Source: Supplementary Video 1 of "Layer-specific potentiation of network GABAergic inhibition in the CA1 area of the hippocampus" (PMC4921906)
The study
The authors stain 350 µm sagittal slices of dorsal hippocampus from adult male C57BL/6-N mice with the voltage-sensitive dye Di-4-ANEPPS, stimulate electrically, and examine excitatory and inhibitory network signals in CA1 and its layers.

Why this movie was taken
It is the drug-free reference recording (normal ACSF, no receptor blockers). A concentric bipolar electrode in the part of stratum radiatum nearest CA3 stimulates the Schaffer collateral pathway (200 µs pulse). Colour over the grey slice image shows normalised, spatially smoothed fractional fluorescence change: green to red is depolarization, blue to purple hyperpolarization. Values outside a CA1 region of interest were set to zero, so colour can appear only there. Recordings were averages of 15 sweeps. Single panel; frames 2.2 ms apart; printed clock runs from 94.60 to 154.00 ms. The clock time of the stimulus is not stated. No scale bar; camera pixels were 33.3 × 37.5 µm, but the movie may be rescaled.

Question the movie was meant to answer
How does membrane potential change across CA1 over time around a stimulus to the Schaffer collaterals, and where?

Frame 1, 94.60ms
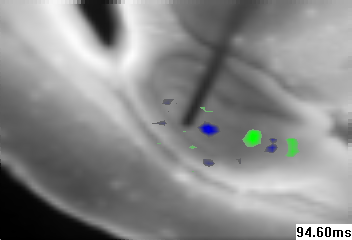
The system is hippocampal area CA1, whose pyramidal cells lie in a thin cell-body layer, with basal dendrites in stratum oriens toward the bright fibre tracts and apical dendrites crossing stratum radiatum. A faint dark band, about 200 µm from the slit beyond the fibre tracts and continuous with the curve toward CA3, is probably the cell-body layer; the electrode tip ends only about 70 µm into radiatum from it. CA3 axons, the Schaffer collaterals, run through radiatum and release glutamate onto those dendrites. From other work, AMPA receptors carry most of the fast depolarization; the same axons recruit interneurons, whose GABA release then limits pyramidal firing. Di-4-ANEPPS sits in all the membranes, so each pixel sums dendrites, axons and somata, weighted toward the abundant dendrites; little glial signal has been found with this dye in similar slices [PMC6207578]. With no receptor blockers present, excitation and inhibition are both intact.

At 94.60 ms CA1 appears to be at rest. Small islands of apparent depolarization and hyperpolarization are scattered among each other, following no layer and not spreading from the electrode; one of the strongest depolarized spots lies well away from the tip, while a hyperpolarized one sits beside it. Such a mixture is most likely residual recording noise blurred into patches by smoothing. Spontaneous local activity is less likely, because averaging 15 sweeps dilutes events not locked to the stimulus.

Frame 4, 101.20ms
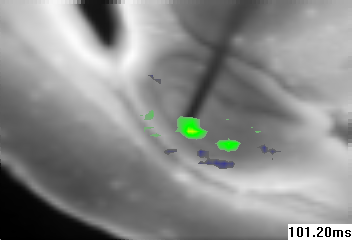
CA1 is probably beginning to respond to the stimulus. At 101.20 ms membranes in stratum radiatum right at the electrode tip depolarize, more strongly than any patch so far, and none of this was present there 2.2 ms earlier. That abruptness and location suggest the pulse arrived at about this time and directly excited Schaffer collateral axons, along with nearby dendrites. Glutamate release may just be starting to add to it; the dye cannot separate axonal from synaptic depolarization, and a residual stimulus artefact is also possible.

A second depolarized patch farther along radiatum, away from CA3, fits axons carrying spikes along the pathway, but it is only marginally stronger than the resting patches, so it remains uncertain. Up to 99.00 ms those patches kept moving and even reversed sign in place, which supports the earlier noise reading. The weak hyperpolarization lies beyond the cell-body layer, in stratum oriens, and is within that range too, so it is not yet evidence of inhibition.

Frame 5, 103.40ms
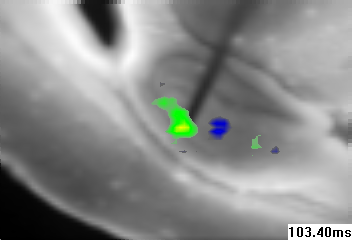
CA1 keeps a depolarized focus beside the electrode tip, but excitation has not visibly travelled away from CA3. The focus is about as strong as 2.2 ms earlier, with its peak slightly nearer the cell-body layer and a weaker arm reaching toward CA3. In a companion recording of the same slice, where only weak depolarization ever develops, a focus also appears at the tip at 101.20 ms and strengthens at 103.40 ms. That repeat marks it as locked to the stimulus, which therefore probably arrived by about 101 ms. Directly excited axons and nearby membranes are its likeliest source, with a residual artefact still possible. The arm might reflect spikes running backward toward CA3, but smoothed noise could also produce it.

Farther along radiatum, the earlier depolarized patch has gone and a compact hyperpolarized one lies nearer the electrode. Schaffer collateral spikes should already have run some distance along the layer, but thin axons dispersed through the slice probably add too little membrane signal to cross the display threshold. The hyperpolarization is isolated and abrupt, so it is probably noise rather than GABAergic inhibition, which should follow recruited excitation.

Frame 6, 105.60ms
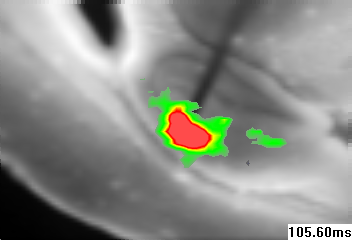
CA1 now responds unmistakably to the Schaffer collateral pulse. Within 2.2 ms the weak focus beside the electrode becomes a broad depolarization that reaches the top of the scale in its core, so its true peak is unknown. It follows the first tip focus by about 4 ms, a delay that fits axonal conduction and glutamate release; in another mouse slice study, depolarization near the electrode was present 4 ms after the stimulus [PMC4271495]. AMPA-receptor currents are therefore the likeliest main source. In the companion recording of the same slice, where no large response develops, only weak, patchy depolarization remains at this time, so direct axon and dendrite excitation alone probably cannot account for the rise.

The saturated core covers proximal radiatum at the tip and the probable cell-body layer, with about a third of its area beyond that band in stratum oriens, and a weak lobe reaching farther into oriens. Synaptic current spreading from apical dendrites to somata, or excitation of basal dendrites, could do this. Pyramidal firing is possible but not shown, and smoothing blurs the layer boundaries.

A separate weak patch farther along radiatum could be the leading volley, but still resembles noise. No net inhibition is evident yet.

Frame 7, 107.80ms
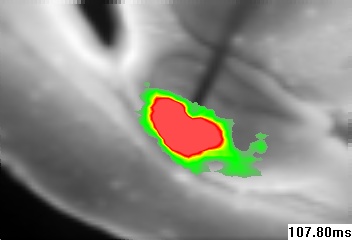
CA1's excitation is still growing, and its saturated core expands about 2.7-fold in area within 2.2 ms. A spike in any one axon lasts only about a millisecond, so growth across a second frame supports glutamate depolarizing pyramidal cells through AMPA receptors, although staggered axon spikes could contribute.

The core expands both away from CA3 and at least as far toward it. The backward growth could reflect antidromic spikes in Schaffer collaterals and synapses along those axons, or current spreading from the tip.

Strong depolarization now fully covers the probable cell-body layer near the electrode. About 40% of the saturated core lies beyond it in stratum oriens, most clearly on the CA3 side, where basal dendrites run. Synaptic current flowing from apical dendrites through the somata, Schaffer collateral branches ending on basal dendrites, or pyramidal firing could each do this; the dye cannot separate them. A weaker arm runs through oriens away from CA3. The distal patch in radiatum has mostly gone rather than advancing, which weakens its reading as a leading volley. No net hyperpolarization appears, though GABAergic inhibition could be masked by the stronger excitation.

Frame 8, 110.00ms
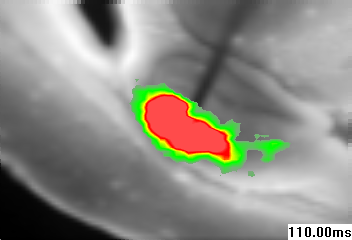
CA1's excitation is still being sustained, but its spread is slowing: the saturated core, which grew about 2.7-fold over the previous interval, now gains only about 13% and mainly lengthens, both away from CA3 and slightly toward it, to roughly 700 µm. This is about 9 ms after the first tip focus; in another mouse slice study the fast synaptic depolarization peaked 8–10 ms after stimulation [PMC4271495]. Persistence well beyond a single axon spike supports AMPA-receptor currents as the main source, and elongation along the layer fits recruitment along Schaffer collaterals. Saturation hides whether its peak is still rising.

The core still spans proximal stratum radiatum, the cell-body layer and the near part of stratum oriens, so somata and basal dendrites remain depolarized with the apical dendrites. Only the weak arm through oriens away from CA3 has nearly vanished; it may have been noise or a brief response. Early feedforward GABAergic inhibition could also curb depolarization there, but no net hyperpolarization is visible to support it.

A weak strip now links the core to a more distant patch in radiatum. It might be the volley advancing, but similar patches have come and gone.

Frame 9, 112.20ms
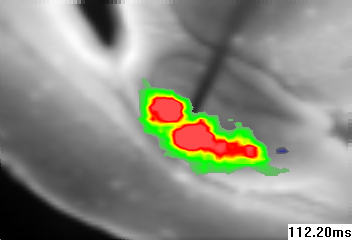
CA1's excitation is starting to subside near the electrode while its leading edge still advances along the layers away from CA3. The saturated core shrinks by roughly half and splits into two, with only moderate depolarization between them, and the margin facing CA3 pulls back. Meanwhile strong depolarization reaches about 200 µm farther along. Later arrival at more distant synapses would produce this order, which supports conduction along Schaffer collaterals better than current spreading passively from the tip.

Stratum oriens loses strong depolarization first: the share of the saturated core beyond the cell-body layer falls from about 40% to 26%, while the cell-body layer and proximal radiatum stay strong. Basal dendrites could repolarize early because they receive less excitation. Feedforward GABAergic inhibition could add to this: in other mouse slices, basal dendrites responded to Schaffer collateral stimulation mostly with hyperpolarization [PMC3823620]. The frames cannot tell these apart from simply decaying AMPA-receptor currents. The split could mark separate peaks previously hidden by saturation.

Weak depolarization has broadened in oriens beneath the advancing part. The front has entered the earlier weak strip, yet the patch beyond it has vanished, leaving only a tiny, noise-like hyperpolarized spot nearby, so that patch was probably not the volley.

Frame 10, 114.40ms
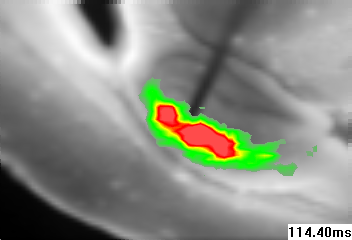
CA1's strong excitation is contracting toward the middle of its response and onto the stratum radiatum side. The saturated core on the CA3 side shrinks, and the strong distal extension drops to weak or moderate depolarization, while the core just below and beyond the electrode tip persists. Only about 12% of the saturated area now lies beyond the cell-body layer, against about 40% at its largest, so strong depolarization has largely left stratum oriens. About 9 ms after the clear onset, the lasting centre fits AMPA-receptor currents in proximal apical dendrites, since a single axonal spike would be over.

Weak depolarization still stretches along radiatum away from CA3 and covers more of its far part, although the strong front has retreated. The earlier strong advance was therefore brief: it could have been a passing, dispersing volley with fewer recruited synapses, or partly fluctuation.

Strong depolarization again bridges the two cores, so the earlier split probably did not mark lasting local inhibition. No net hyperpolarization is visible here, but in the companion recording of the same slice, where the large depolarization is absent, membranes around the tip are already hyperpolarized at this time. Inhibition is therefore probably already opposing the excitation, hidden beneath it.

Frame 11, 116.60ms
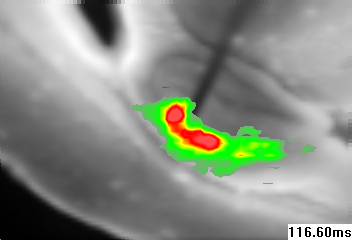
CA1's excitation is now decaying along most of the strongly activated region, including the centre that had seemed to persist. The larger saturated core shrinks by more than half, mainly by losing its end away from CA3, and the smaller core near the tip contracts too. About 11 ms after clear onset, this probably reflects AMPA-receptor currents fading as the membrane repolarizes. What remains saturated is almost entirely in proximal stratum radiatum; only a few percent lies beyond the cell-body layer. Repolarization has thus run from stratum oriens and the somata toward the apical dendrites, as perisomatic GABAergic inhibition could produce, though stronger excitatory input to apical dendrites would too. No net hyperpolarization beyond noise is evident.

Beyond the cores, weak to moderate depolarization holds its length along radiatum and strengthens slightly in patches. Later or slower responses at distant synapses could explain this, but the gain is close to frame-to-frame fluctuation, so it adds little support for a travelling volley.

The arm toward CA3 has gone, while weak lobes reach into oriens beneath the core. They are faint, and similar extensions have been transient, so they do not show renewed spread to basal dendrites; firing remains unproven.

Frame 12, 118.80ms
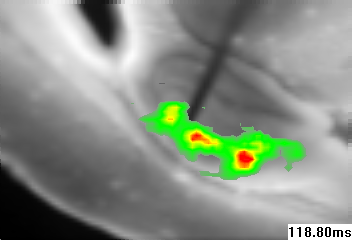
CA1's excitation is falling steeply near the electrode while a second peak rises farther along the layers, away from CA3. Both saturated cores are gone: the CA3-side one drops to moderate depolarization, and the one just beyond the tip keeps only a small strong centre. About 13 ms after clear onset, fading AMPA-receptor currents and membrane repolarization probably explain this, with GABAergic inhibition possibly helping.

The distal focus grows where a moderate spot already lay, so the gain I called close to fluctuation now looks more real. It sits about 600 µm along from the tip, close to the probable cell-body layer. It fits later or slower synaptic responses there, but is rather late for simple Schaffer collateral conduction; recurrent or polysynaptic input is possible, and one frame cannot exclude noise. Weak depolarization also covers more of the far end of the region, while the near end fades.

Beneath this focus, depolarization persists into stratum oriens, but nearer the electrode a gap has opened in oriens. Inhibition of basal dendrites could contribute to that gap, yet no clear net hyperpolarization appears.

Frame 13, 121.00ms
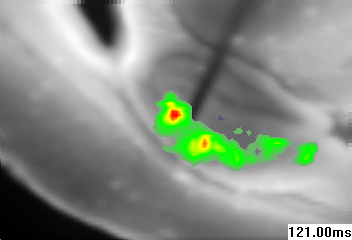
CA1's excitation keeps declining overall, and the late peak farther along the layers does not last. Within 2.2 ms that focus falls from strong to weak depolarization. Pyramidal dendrites usually repolarize over several milliseconds, so a drop this fast fits a fluctuation on top of a fading synaptic response better than the late or polysynaptic input I suggested. Weak depolarization nevertheless still covers much of the far end, so a broader, slower response there is not excluded.

The core just beyond the electrode tip also weakens, probably as AMPA-receptor currents end, with GABAergic inhibition possibly helping. On the CA3 side, however, the membranes depolarize again to a small strong centre. Renewed synaptic drive is possible, but this single-frame rebound is about as brief and local as the distal peak, so I would not call it a second response.

Weak depolarization now partly refills the gap in stratum oriens, which weakens the case for local inhibition of basal dendrites there. Distally, the response breaks into patches, as expected when signal nears noise. The only hyperpolarization is a tiny, isolated spot, so net inhibition is still not shown.

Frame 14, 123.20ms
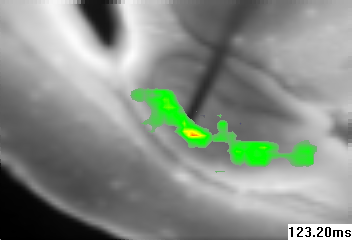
CA1 is still repolarizing around the electrode, about 18 ms after the clear onset. The CA3-side rebound collapses from strong to weak depolarization within 2.2 ms, as expected if it was a fluctuation rather than renewed synaptic drive. The core beyond the tip shrinks to a narrow band in proximal stratum radiatum with a small strong centre, consistent with fading AMPA-receptor currents in apical dendrites.

Depolarization has almost left stratum oriens beneath this core, and only a thin bridge now joins it to the distal response. Membranes there may simply have dropped below the display threshold; GABAergic inhibition could help, but the hyperpolarized specks are too tiny and isolated to show it.

Farther along the layers, weak patches become more continuous rather than fading. Their persistence suggests a genuine residual depolarization, perhaps from later or slower synaptic responses, although the gain itself is within frame-to-frame flicker. The new weak arm toward CA3 resembles earlier transient ones.

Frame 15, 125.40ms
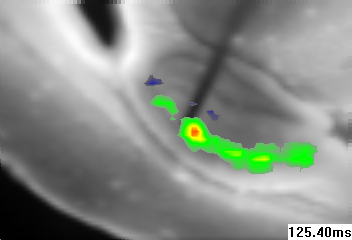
CA1 keeps repolarizing on the CA3 side about 20 ms after the clear onset, while residual depolarization persists just beyond the electrode and along stratum radiatum. The CA3-side membranes shrink to a small weak island, cut off from the tip, and the arm toward CA3 has vanished, as expected if it was transient.

The core beyond the tip stops fading and becomes rounder with a slightly larger strong centre, a gain within earlier flicker. The thin bridge to the distal response has widened into a nearly continuous strip, which favours a threshold effect over local inhibition at the earlier narrowing. Persistence along the layer suggests a slow synaptic tail, possibly with some NMDA-receptor current.

Weak hyperpolarized patches, larger than the preceding specks, appear toward the distal-dendrite side of the response. Dendritic GABAergic inhibition could do this at about this delay, but patches of this kind also occurred at rest, so only persistence or growth would support it.

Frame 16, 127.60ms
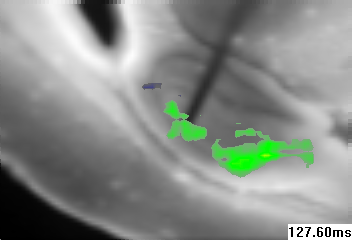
CA1's excitation now largely ends beside the electrode, and the residual depolarization farther along the layers becomes the stronger part of the response. About 22 ms after the clear onset, the core beyond the tip drops from strong to weak within 2.2 ms, so its apparent recovery at 125.40 ms was probably flicker on a decaying synaptic potential.

The distal membranes stay weakly to moderately depolarized, in roughly the same stretch for several frames, which strengthens the case for a slow tail there. Later synaptic responses or some NMDA-receptor current could sustain it. Membranes near the tip could also repolarize sooner because the pulse recruited more local GABAergic inhibition. The companion recording of the same slice makes this plausible: where the large depolarization is absent, hyperpolarization at this time surrounds the tip and spares the distal stretch. The gap between the two regions could still be a threshold effect.

Hyperpolarization does not build here: the patch beside the shaft disappears, and the CA3-side one stays but thins. Net inhibition is therefore not seen, but it could be cancelled by the remaining excitation.

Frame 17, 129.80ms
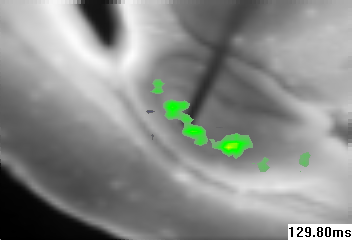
CA1's residual depolarization is breaking up about 24 ms after the clear onset, as the distal stretch loses most of its signal. There the broad response shrinks to one compact moderate focus nearer the electrode and two faint islands, and it withdraws from stratum oriens and the cell-body side. The membranes are probably repolarizing to near the display threshold as synaptic current ends. Such an abrupt loss tempers my case for a slow, possibly NMDA-receptor-assisted tail specific to the distal stretch, although one frame may be flicker.

Around the tip, weak depolarization persists as a narrow chain with slightly stronger centres, a gain within flicker. A low residual potential along the layer, crossing the threshold unevenly, could explain both regions. Stronger inhibition near the electrode remains possible, since excitation and inhibition that nearly cancel would also leave membranes near threshold.

The CA3-side hyperpolarized patch has given way to weak depolarization, as expected of noise. Only tiny specks remain, in oriens, so net GABAergic hyperpolarization is still not shown.

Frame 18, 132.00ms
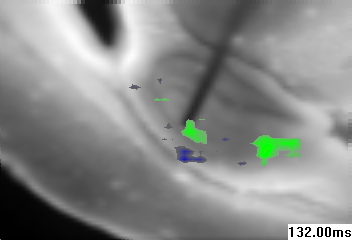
CA1's residual excitation keeps fading around the electrode about 26 ms after the clear onset, and the first sizeable hyperpolarization of the response appears in stratum oriens beneath the tip. On the CA3 side the depolarized chain vanishes except for a sliver, leaving one weak patch at the tip, as expected while the synaptic potential decays.

The hyperpolarized patch lies about 100 µm beyond the cell-body layer, over basal dendrites that had been partly excited. GABA-A receptors opened by interneurons could produce it there and at this delay: in another mouse slice study, net hyperpolarization in oriens followed radiatum stimulation by 28–68 ms [PMC4271495]. It is a better candidate for inhibition than the earlier specks, but resting CA1 showed patches of similar size, so it must persist or grow to count.

Farther along, the moderate focus disappears while the faint islands beyond it are replaced by a broader weak patch. The distal loss at 129.80 ms was therefore partly flicker; this could be a slow synaptic tail near threshold, but such shifting in 2.2 ms does not show a travelling wave.

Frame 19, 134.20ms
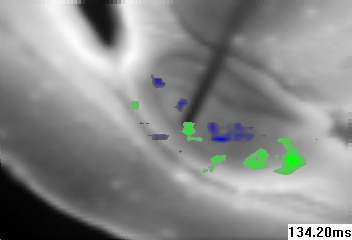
CA1 has nearly repolarized around the electrode about 29 ms after the clear onset, and hyperpolarization now appears within stratum radiatum itself. The patch in stratum oriens beneath the tip, my better candidate for inhibition, is reduced to a speck within 2.2 ms, so it was probably noise.

The new hyperpolarized band is larger and lies beyond the tip, about 200 µm into radiatum; only about half of it overlaps membrane that had been strongly excited. GABAergic inhibition of apical dendrites, through GABA-A or early GABA-B currents, could show there once the masking excitation has decayed. Its sudden appearance and patchiness still allow noise, so it too must persist; smaller patches on the CA3 side are even less certain.

Farther along, weak to moderate depolarization survives but breaks into separate patches, some of them shifted across the cell-body layer into oriens. A residual synaptic tail near threshold could do this. The shift is too abrupt and patchy to show excitation moving between layers.

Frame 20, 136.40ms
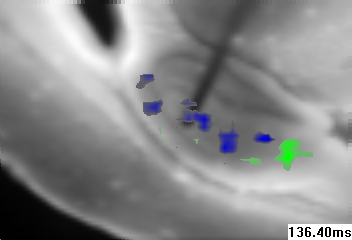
CA1 shifts further toward net hyperpolarization about 31 ms after the clear onset, mostly along the stretch that had been strongly excited. The last depolarized patch at the electrode tip is replaced by a hyperpolarized one within 2.2 ms. The band beyond the tip partly persists, breaking into a compact patch in stratum radiatum and a smaller one farther along.

Together with patches on the CA3 side, these now form a broken chain along the region. Hyperpolarization covers nearly three times the largest area it held there at rest, which strengthens the case for GABA-A or early GABA-B inhibition emerging as excitation fades. The companion recording of the same slice supports this: without the large depolarization, membranes around the tip are hyperpolarized at this time. The individual patches still shift too much to map the inhibited layer, and noise contributes to them.

Farther from CA3, one moderate depolarized focus survives near its previous site, possibly a residual synaptic tail. A uniform baseline drift is unlikely while that focus persists. Its neighbour shrinks to a sliver, and depolarization in stratum oriens has mostly gone, so its earlier shift there was transient.

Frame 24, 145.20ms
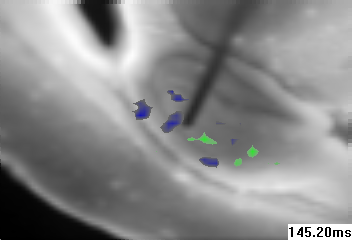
CA1 stays weakly biased toward hyperpolarization through 143.00 ms and approaches rest at 145.20 ms, about 40 ms after the clear onset. The chain does not hold its shape: patches beyond the tip scatter and fade within a few milliseconds, and membranes beside the tip swing from hyperpolarized to depolarized by 143.00 ms. Yet hyperpolarization in the formerly excited region covers more area in every frame than it did at rest, and it recurs throughout on the CA3 side of the tip. A weak GABA-A or GABA-B potential lasting tens of milliseconds, with noise making its outline flicker, fits this. The companion recording of the same slice agrees: hyperpolarization around the tip persists across this whole interval there. In the reference condition inhibition may also act by shunting, which changes voltage little near the GABA reversal potential.

The distal depolarized focus strengthens briefly at 138.60 ms, then shrinks and is gone by 143.00 ms. Having outlasted excitation near the tip over several frames, it was probably the end of a slow synaptic tail. The weak patches of both signs left at 145.20 ms resemble those before the response, so the bias there is small.

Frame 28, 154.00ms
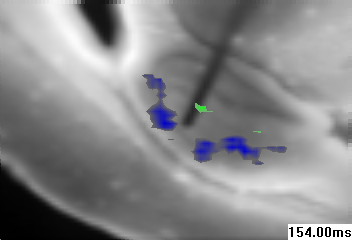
CA1 drifts further toward net hyperpolarization from about 42 to 48 ms after the clear onset, on both sides of the electrode tip. On the CA3 side it recurs in every frame. Just beyond the tip, formerly excited membranes hyperpolarize weakly at 147.40 ms, strongly at 149.60 ms, less at 151.80 ms, then along a longer band at 154.00 ms. Depolarized patches flare at 149.60 ms but are nearly gone afterward, so the balanced mixture of signs seen at rest no longer holds.

At 149.60 and 154.00 ms the hyperpolarization is most extensive along the probable cell-body layer and reaches into proximal radiatum. This fits perisomatic and proximal dendritic inhibition, carried by late GABA-A or rising GABA-B currents; an afterhyperpolarization could contribute if cells fired. In the companion recording of the same slice, where the large depolarization is absent, hyperpolarization is strongest in the same layer around the tip, which favours an evoked inhibitory potential over noise. The patches still change shape and strength every 2.2 ms. Baseline drift or dye bleaching should bias the signal more evenly, whereas most of the hyperpolarized area lies where cells had been excited. Selective receptor blockers would be needed to identify the source.

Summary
Schaffer collateral axons from CA3 excite CA1 pyramidal cells, mainly through dendrites in stratum radiatum, while interneurons recruited by the same pulse oppose this with GABA. Before 101.20 ms CA1 showed only shifting, noise-like patches. A focus at the electrode tip at 101.20–103.40 ms was probably direct excitation, because it recurs at the same times in a companion recording of the same slice that lacks the large response. At 105.60 ms CA1 depolarized abruptly, about 4 ms after that focus, so glutamate acting on AMPA receptors probably carried most of it. The saturated region grew about 2.7-fold by 107.80 ms and reached roughly 700 µm in length by 110.00 ms, spanning radiatum, the probable cell-body layer and nearby stratum oriens. From 112.20 to 116.60 ms strong depolarization left oriens first and contracted onto proximal radiatum. Excitation near the tip then faded: the saturated cores had gone by 118.80 ms, and the response was fragmented by 129.80 ms. A weaker distal depolarization rose later and lasted until about 140 ms. Hyperpolarization in the formerly excited region exceeded its resting extent from 134.20 ms and was widest at 154.00 ms, probably reflecting inhibition.

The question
The movie answers most of this. Large depolarization starts between 103.40 and 105.60 ms, covers its largest strong area near 110.00 ms and mostly fades by 129.80 ms. It is strongest around and just beyond the electrode, in proximal radiatum and across the cell-body layer, enters oriens early and briefly, and weakens away from CA3. Saturation hides its true peak, and smoothing blurs layer boundaries. Travel along CA1 is suggested by the brief strong advance at 112.20 ms and by the later distal response. Late hyperpolarization is patchy but concentrated where cells had been excited. The movie cannot show its receptor, or whether pyramidal cells fired, and it ends before hyperpolarization resolves.

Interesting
First, strong depolarization leaves oriens and then the somatic side before proximal radiatum (112.20–116.60 ms). Perisomatic and basal inhibition could cut excitation short there; stronger apical input is an alternative. I am fairly confident of the order and moderately unsure of the cause. A GABA-A blocker in the same slice should delay the withdrawal from oriens if inhibition drives it.

Second, late hyperpolarization follows the formerly excited region on both sides of the tip. The companion recording of the same slice, under a condition not stated to me, shows it clearly there from about 114 ms and for well over 100 ms, so in this movie it is probably masked and partly cancelled by excitation. I have moderate confidence that it is inhibitory. Separate GABA-A and GABA-B blockers would identify the source.

Third, the distal stretch stays depolarized after excitation near the tip has weakened (about 119–139 ms), well above the same stretch in the companion. Slow NMDA-receptor current, later synaptic arrival or weaker local inhibition could explain it; the companion's hyperpolarization largely spares that stretch, which favours the last. My confidence is moderate because it flickers near threshold. Pixel traces across slices, with and without NMDA-receptor and GABA-A blockers, would test this.

Fourth, strong excitation spreads toward CA3 as well as away from it (107.80–110.00 ms). Antidromic spikes could invade collateral branches and release glutamate behind the electrode. I am confident of the spread but unsure of the cause; blocking glutamate receptors and then adding tetrodotoxin would separate synaptic, axonal and passive parts.

